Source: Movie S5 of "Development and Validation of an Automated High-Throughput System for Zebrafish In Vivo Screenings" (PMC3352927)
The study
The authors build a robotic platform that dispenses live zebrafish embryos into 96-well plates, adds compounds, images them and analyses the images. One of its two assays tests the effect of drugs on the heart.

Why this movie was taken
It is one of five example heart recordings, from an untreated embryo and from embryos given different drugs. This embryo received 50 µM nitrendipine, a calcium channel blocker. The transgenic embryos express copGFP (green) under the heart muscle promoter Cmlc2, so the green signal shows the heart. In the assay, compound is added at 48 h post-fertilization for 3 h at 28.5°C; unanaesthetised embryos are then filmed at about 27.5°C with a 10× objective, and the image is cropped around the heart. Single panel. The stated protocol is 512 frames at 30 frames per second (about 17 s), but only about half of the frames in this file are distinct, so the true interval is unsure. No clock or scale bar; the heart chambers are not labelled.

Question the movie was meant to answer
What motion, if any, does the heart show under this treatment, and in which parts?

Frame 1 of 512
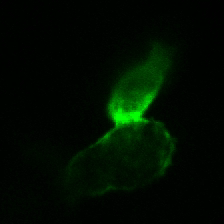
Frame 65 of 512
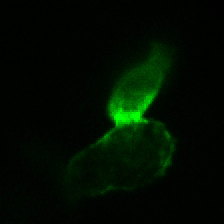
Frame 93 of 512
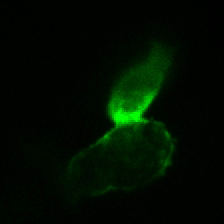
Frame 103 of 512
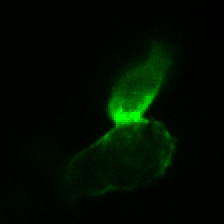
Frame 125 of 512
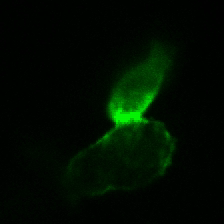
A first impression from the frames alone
A slow, regular nudge persists in a heart that no longer pumps. The shift cannot be seen by eye in these sheets. The earlier notes measured it as the canal moving toward the outflow end and slipping back within about 0.4 s. It occurs twelve times, with peaks near frames 7, 53, 99, 143 and onward to 504, or about 1.5 s apart at the stated rate. The size is under a hundredth of the canal's width. Such regularity argues against random drift. One guess is that a slow pacemaker still fires into muscle with almost no calcium trigger, which would make the block nearly complete rather than total. Other options are a rhythmic push from the body, stage vibration, or a repeating cycle from duplicated or compressed frames. The notes found no such rhythm in the untreated and lidocaine recordings, which weakens a general file artefact, although a large beat could hide it in the untreated one.

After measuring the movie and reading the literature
A drug-stopped fish heart still twitches slowly
In one zebrafish embryo whose heart looks stopped under a high dose of a calcium channel blocker, the heart shifts by about a fifth of a pixel twelve times at even intervals (about 40 times a minute at the stated frame rate), and it deforms as it does so, which suggests, but does not prove, a very faint leftover heartbeat.

The tests that would settle the cause could not be run: this is one embryo, with no calcium or voltage signal, no body landmark and no original file. What follows is about motion; its cause is inferred.

The heart in Movie S5 illustrates heart failure under 50 uM nitrendipine, and by eye nothing moves. Tracked below one pixel, it does, regularly. Twelve events occur in 512 frames, 45.2 +/- 1.1 frames apart, with a spectral line hundreds of times the median. At the canal between the chambers the shift is about 0.2 pixel. Four image parts each dip at 12 of 12 events. The first reader's rhythm, peaks, direction and size hold. Two corrections: the canal traces a small loop, up first and right about nine frames later, and 512 of 512 decoded frames are distinct.

Is it the heart or the rig? None of five background patches carries a clear line at this frequency, though total brightness has a minor one. The rhythm is absent from the untreated recording, where an injected copy is recovered; lidocaine is fairly clean, while terfenadine and cisapride cannot decide. A rigid shift of the same size, given this movie's own noise, yields nearly equal timing everywhere. The real heart departs clearly from that in three of seven regions: outflow, right atrial wall and atrial floor; the other four move almost together. The atrium stretches by about 0.13% per event, and the two chambers rotate in opposite senses. Against contraction, ventricular shortening and a brightness change were not detected, narrowing is weak, and the slow drift deforms the heart too.

The best reading is a residual beat at about 40 per minute, if 30 frames per second is right, at about 72%. A rhythmic push or tilt from neighbouring tissue is the main rival, at about 20%, and nothing in view tests it. The region that starts the motion cannot be named.

The parts of the paper I read do not report it. They list nitrendipine as bradycardia at 5 and 10 uM, ventricular failure at 20 and heart failure at 50 uM, and cardiac arrest in Table 2. Frequency analysis runs only if optical flow passes a threshold, so a beat this small may be missed; the threshold is not given.

Slowed, weakened beating under nifedipine is known (PMC8771564), as is near-complete loss of electrical and calcium signals at 54 hpf (PMC4161048). What is left as new is a tiny regular motion in one heart scored as stopped: a new case of a known kind.

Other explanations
(a) Rhythmic push, or out-of-plane tilt, from neighbouring tissue deforming a passive heart: about 20%. For: a tethered heart would deform non-rigidly, tilt would look like stretch, and 4 of 7 regions move almost together. Against: interval CV 2.4%; no steady 0.66 Hz body rhythm is known to me at this stage (established knowledge); moving embryos were discarded. Not tested, as no non-heart landmark is in view. (b) Stage, camera or crop vibration: about 4%. Against: 3 of 7 regions depart from the rigid control; absent in S1 where an injected copy is found. (c) File, keyframe, duplicate or brightness artefact: about 3%. Against: 512 of 512 frames distinct, 0 of 5 background patches. Against this dismissal: a minor line in total brightness, and original keyframes not available. (d) Random drift or noise: under 1%. (e) Within the residual beat: one chamber or the venous pole may drag the rest. Open.

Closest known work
Nearest: PMC8771564 (passages opened). 100 uM nifedipine, a related drug, lowers heart rate and calcium in 3 and 5 dpf larvae and cuts fractional shortening to 35-40% of baseline. Same: slow, weakened beat under L-type block. Differs: clearly beating, older, not classed as arrest. PMC4161048 (passages opened): at 54 hpf 10 uM nifedipine largely suppressed voltage and calcium signals in both chambers, reversibly; at 90-102 hpf a small ventricular calcium transient remained, possibly from incomplete block. Same: near-complete block at almost this stage. Differs: blebbistatin stopped contraction, so residual motion could not be seen; its strong electrical suppression at 54 hpf also speaks somewhat against a well-kept pacemaker here. Left as new: a regular motion under a quarter pixel, with deformation, in 1 embryo heart scored as stopped. Titles and openings only: PMC7555812, PMC11118826, PMC8533351, PMC3473062. Unopened lead from memory: island beat (L-type channel) mutants. Ten searches found no such report.

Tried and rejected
Exact repeats: 0 of 512. Odd/even alternation: none. Background and PNG size as sources: no clear line; total brightness has a minor one. Ventricular shortening: lengthwise null, crosswise weak, divergence p 0.04. Brightness change per beat: null. Slow drift as a rigid control: failed, as it deforms the atrium too; a synthetic rigid loop replaced it. A one-way conduction wave: not claimed, as the outflow leads in y and is near antiphase in x. Injection control: failed to recover cleanly in S3 and S4. Saturated pixels near the canal were masked in strain and phase tests. Not run, for lack of material: body landmark, calcium or voltage, replicate embryos, original keyframes, out-of-plane tilt.

